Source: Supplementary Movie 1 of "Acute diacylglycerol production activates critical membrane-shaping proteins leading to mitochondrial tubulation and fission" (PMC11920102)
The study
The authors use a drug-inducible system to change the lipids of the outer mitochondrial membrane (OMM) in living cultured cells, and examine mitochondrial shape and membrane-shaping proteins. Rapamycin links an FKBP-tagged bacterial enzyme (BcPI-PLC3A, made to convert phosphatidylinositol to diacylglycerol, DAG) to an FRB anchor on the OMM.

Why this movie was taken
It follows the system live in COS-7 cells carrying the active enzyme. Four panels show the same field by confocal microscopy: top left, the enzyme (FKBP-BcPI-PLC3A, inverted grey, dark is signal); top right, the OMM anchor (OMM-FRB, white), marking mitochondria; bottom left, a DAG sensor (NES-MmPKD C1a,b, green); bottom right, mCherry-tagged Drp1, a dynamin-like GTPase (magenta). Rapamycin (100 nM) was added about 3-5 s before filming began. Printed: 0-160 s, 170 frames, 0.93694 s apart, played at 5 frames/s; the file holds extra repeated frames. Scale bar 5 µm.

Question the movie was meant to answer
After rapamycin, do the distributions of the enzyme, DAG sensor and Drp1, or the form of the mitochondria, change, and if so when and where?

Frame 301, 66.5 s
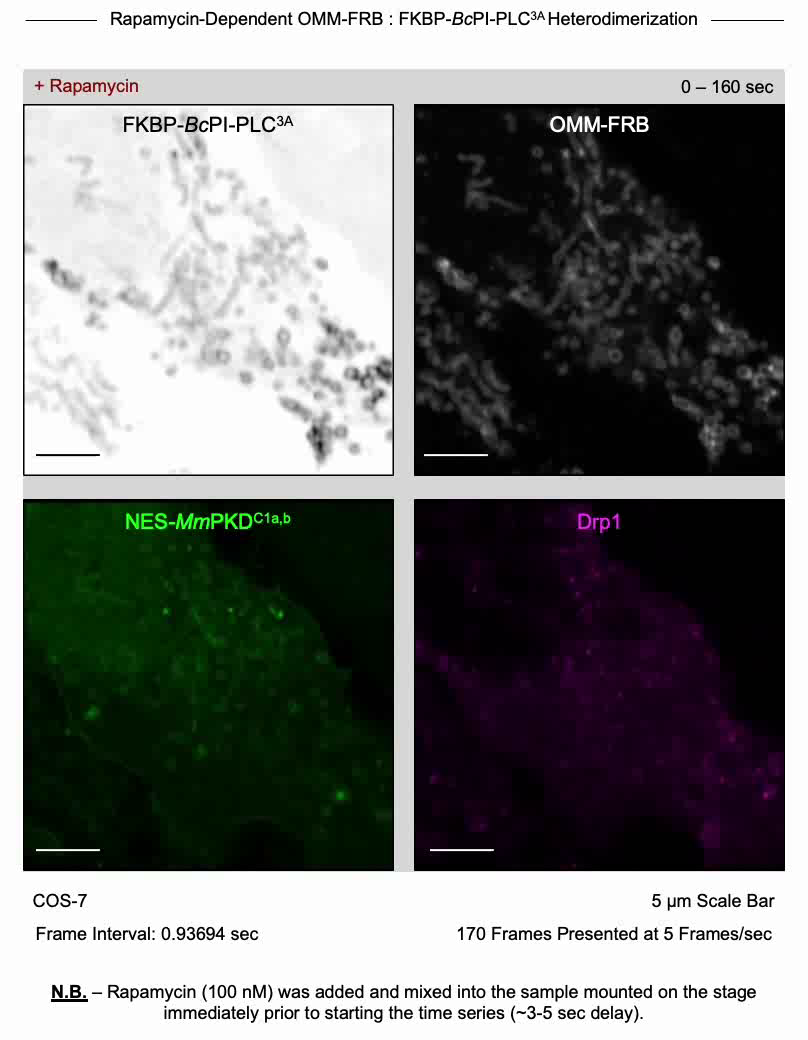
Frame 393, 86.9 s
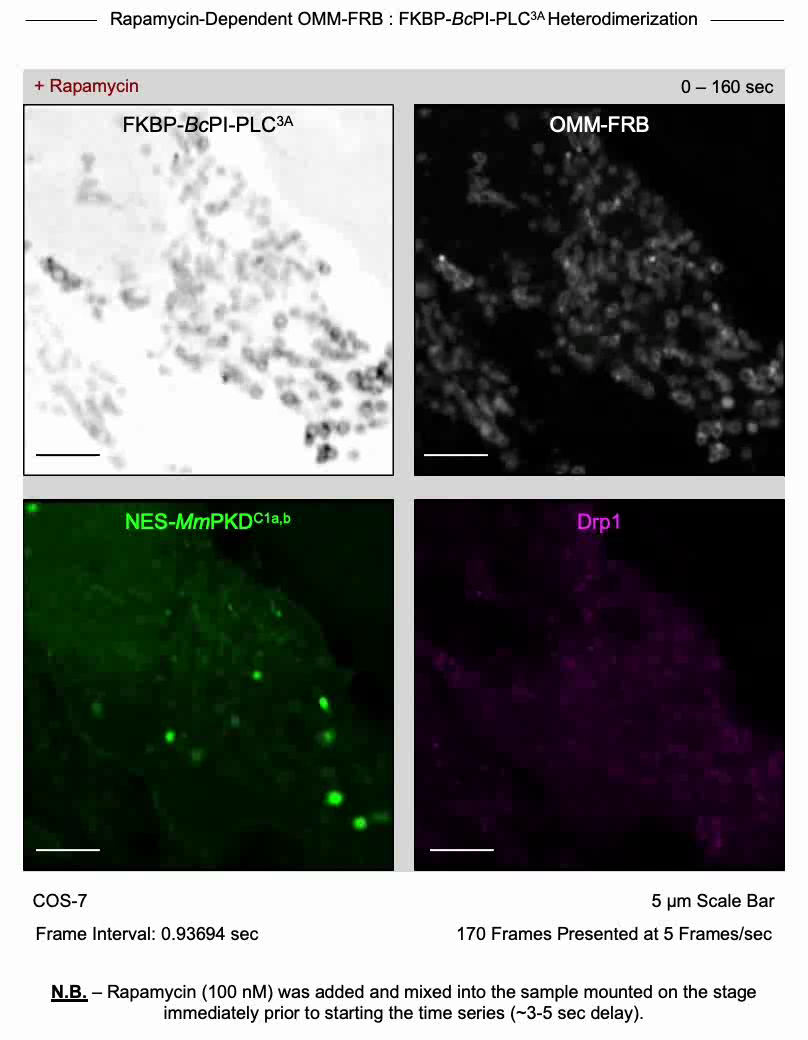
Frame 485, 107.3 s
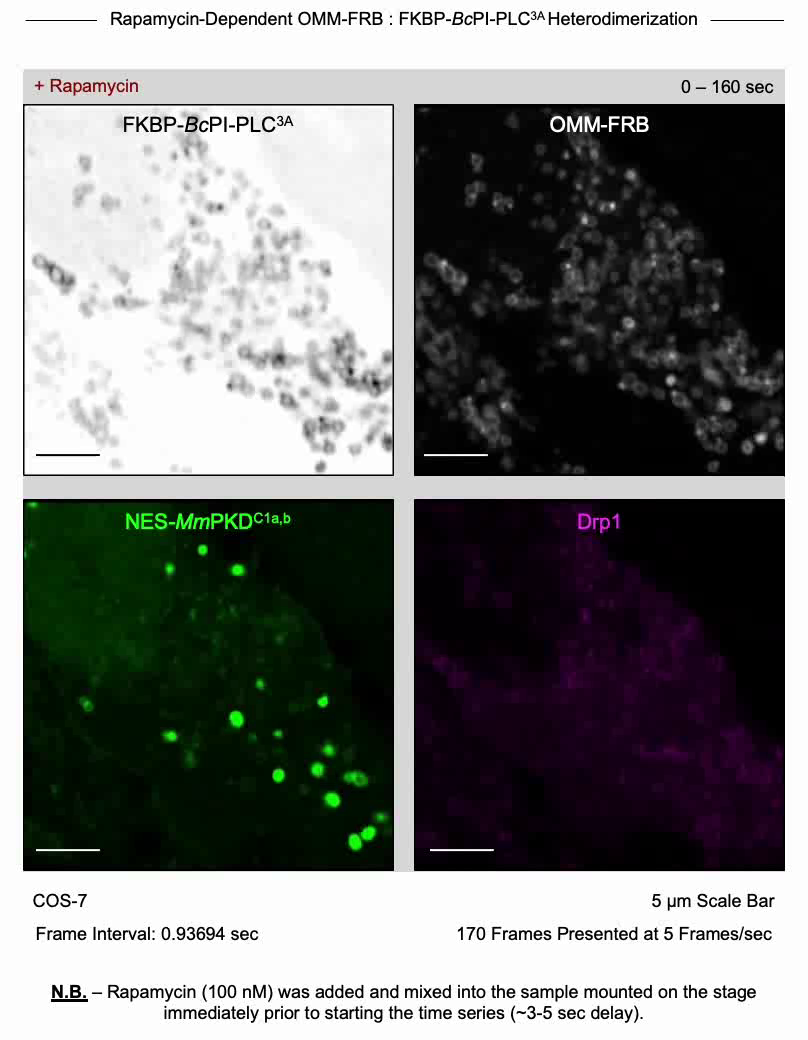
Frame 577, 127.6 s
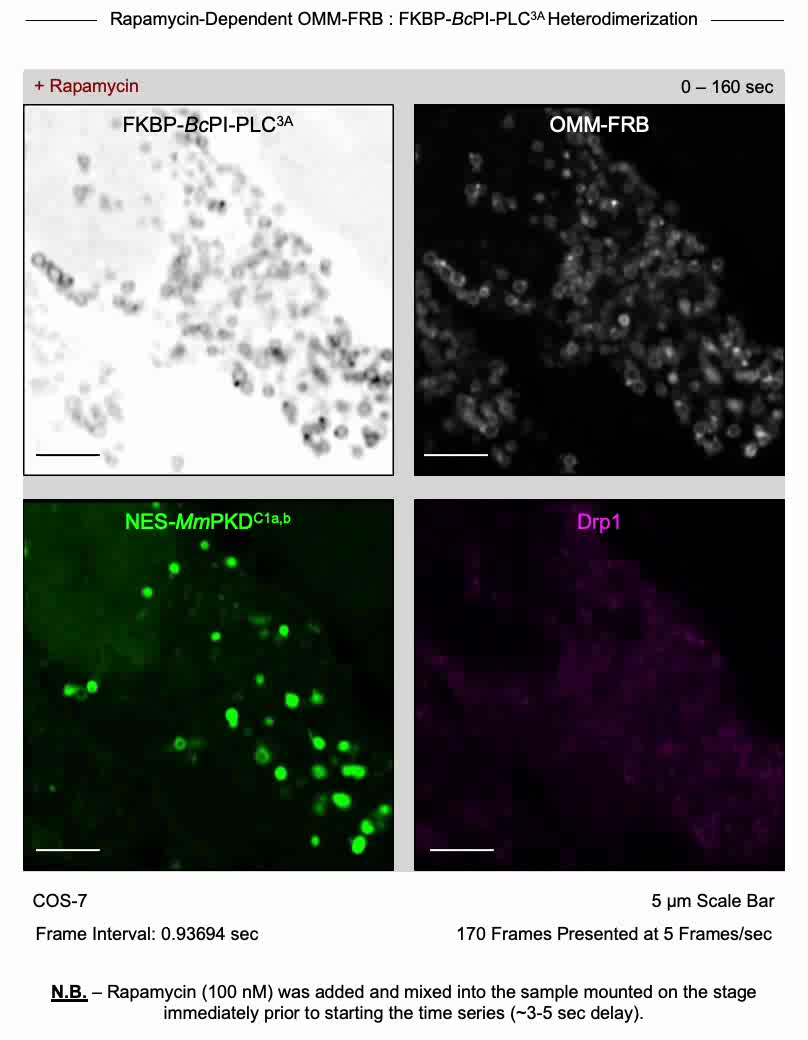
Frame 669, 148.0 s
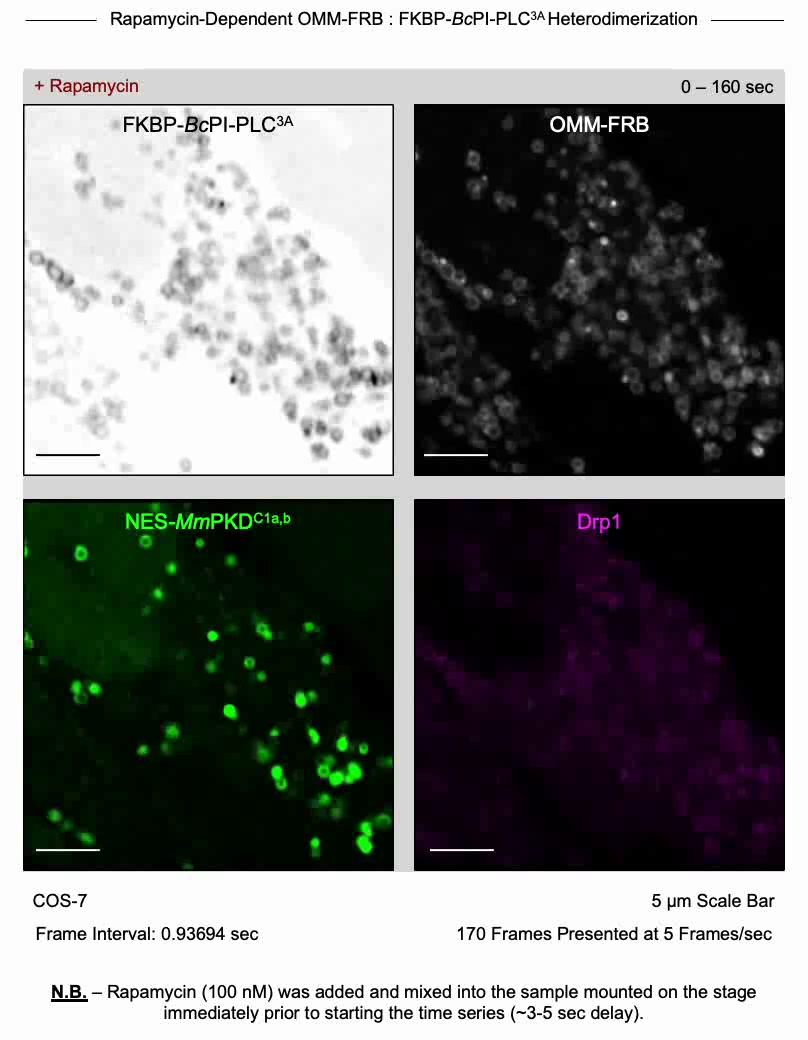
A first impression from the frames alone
Strong DAG-sensor capture switches on one mitochondrion at a time, long after PI-PLC has reached all of them. Seen: PI-PLC marks essentially every mitochondrion by about 30-60 s and nearly all are short or round by about 107 s. Strong sensor capture starts only at about 65 s. It then jumps from dark to bright within a few seconds in single bodies, beside equally enzyme-rich neighbours that stay dark. Established: separated mitochondria cannot share OMM lipid by lateral diffusion. Inference: each organelle has a switch other than enzyme dose. Candidates are a DAG density threshold for the two-C1-domain sensor, failure of a local DAG sink, opening of a PI supply route such as an ER contact, or OMM failure that exposes new membrane. A simple enzyme-dose effect would give graded, nearly simultaneous labelling.

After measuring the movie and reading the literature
Mitochondria capture the diacylglycerol probe one by one
In one filmed cell whose mitochondria were all coated with a lipid-cutting enzyme, the fluorescent diacylglycerol probe became bright on only about a fifth of them by 160 s, at widely scattered times and with no preference for those carrying more enzyme.

What is missing comes first: this is one cell, none of the four other movies opened gives an independent timed repeat, and no ER, membrane-integrity or z-stack data accompany it. The cause is therefore untested.

What is seen: once the PI-cutting enzyme outlines the network, the DAG probe does not light all mitochondria together. At 60 s, 0 of 110 detected bodies are strongly probe-positive; at 158 s, 21 of 109 are. I tracked 41 onsets between 69 and 157 s; 31 rose within 10 s and 10 took 10-20 s. Enzyme does not pick the winners: bright and dark bodies carry the same amount (p=0.83) and 19 of the 27 most enzyme-rich bodies are dark. Onset time is unrelated to enzyme and neighbours are not synchronised.

Several results narrow the first reader's 'switch'. Just before half-rise the switchers already hold more probe than neighbours (34.6 vs 26.5, p=0.0008) and carry slightly less enzyme per OMM. End values include 12 intermediates among 108 bodies. The free probe halves as spots brighten, and bright bodies saturate the display, so competition and display can sharpen a gradual lipid change. Nineteen of 37 tracks had no resolvable enzyme body just before onset. In 14 that did on both sides, median enzyme stayed flat while probe rose 5.6-fold, but only 3 were individually stable, so focus entry remains possible for many events. Whether a weak network-wide phase precedes strong capture is unresolved: two measures disagree, and a HeLa curve in the paper rises from the first 15 s.

The favoured inference, about 50%, is that PI supply and DAG clearance differ among separated mitochondria, amplified by the probe. A connected Drp1-knockout field is more evenly labelled, but another knockout cell has bright bodies. OMM rupture is less likely: some events are probe rings, and average membrane potential and matrix calcium are unchanged. Rupture in a minority is untested.

The source paper already reports the DAG-enriched subset and proposes uneven PI re-supply or clearance; Supplementary Fig. 3b shows this movie as 'Selective Enrichment of the DAG Biosensor'. The nearest other paper opened, PMC7054989, reports averaged mitochondrial DAG and warns of probe depletion. What remains new is kinetic detail from one cell: scattered onsets without enzyme preference.

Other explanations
1. Cooperative two-C1 threshold plus probe competition, with only modest DAG differences. For: free sensor halves as spots grow; mutating one C1 domain largely abolishes translocation. Against: new bodies keep lighting while the free pool falls. Missing test: sensor titration. About 22% as main cause, likely a contributor.
2. Focus entry or movement of already-labelled bodies. For: 19 of 37 tracks had no resolvable enzyme body just before onset, and enzyme changed more than 15% in 11 of 14 paired tracks. Against: median enzyme ratio 0.97 with sensor 5.6-fold up; 3 stable tracks rose about 8-fold; bright count grows 0 to 21 while detected mitochondria stay near 110. Missing test: z-stack. About 13%.
3. OMM failure exposing inner membrane. For: one organelle at a time; many bodies look filled. Against: about 5 of 18 gallery events are sensor rings; filled discs also arise from saturated small rings; TMRM and matrix Ca2+ unchanged in other cells, on average. Missing test: intermembrane-space marker. About 8%.
4. Enzyme dose. Against: no positive relation in any comparison, and before onset slightly less enzyme. About 4%.
5. Non-mitochondrial DAG vesicles docking. Against: ring events. For: half the tracks lack a visible enzyme body. About 3%.

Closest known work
Nearest: PMC11920102 (source, opened). Same movie, same bright subset, same supply/clearance explanations. Left as new: onset timing of 41 events, rise times, no positive enzyme dependence, no neighbour synchrony, sensor depletion; all from one cell.
PMC7054989 (JCB 2020, opened at matching passages): split PI-PLC anchored to the OMM with a C1ab probe gives transient mitochondrial DAG, plotted as a mean per compartment; warns of probe depletion by DAG-rich membranes. No single-mitochondrion onset in the passages read.
PMC7054996: tried, not in the open collection; not assessed.
PMC8429648 (ORP1L PI4P at three-way contacts) and PMC12915832 (OMM-rupture biosensor): titles and abstract openings only; related ideas, different settings.

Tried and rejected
1) Lower enzyme as a signature of switching: 37 vs 64, p=4e-5, reduced to p=0.09 when an enzyme body was required; a small enzyme/OMM deficit (p=0.006, n=18, about 2 px panel offset) remains. Not claimed. 2) Enzyme rise at onset in aligned traces vanished when both sides were centred on an enzyme body (ratio 0.97). 3) Propagating wave: no neighbour correlation (p=0.64); a weak positional trend, lower right earlier (rho -0.36, p=0.03, uncorrected), remains. 4) My first wording that a weak network-wide early rise is visible: two measures disagree, withdrawn. 5) My first wording that each body brightens within about seven seconds: that is the median; 10 of 41 took 10-20 s, withdrawn. 6) First Movie 3 measurement was contaminated by panel borders; replaced by a check. 7) Title letters detected as long-lived spots were excluded. Limits: one cell, compressed 8-bit display, spectral overlap (OMM panel about 1.8-fold brighter at onset, a check, consistent with GFP bleed-through).

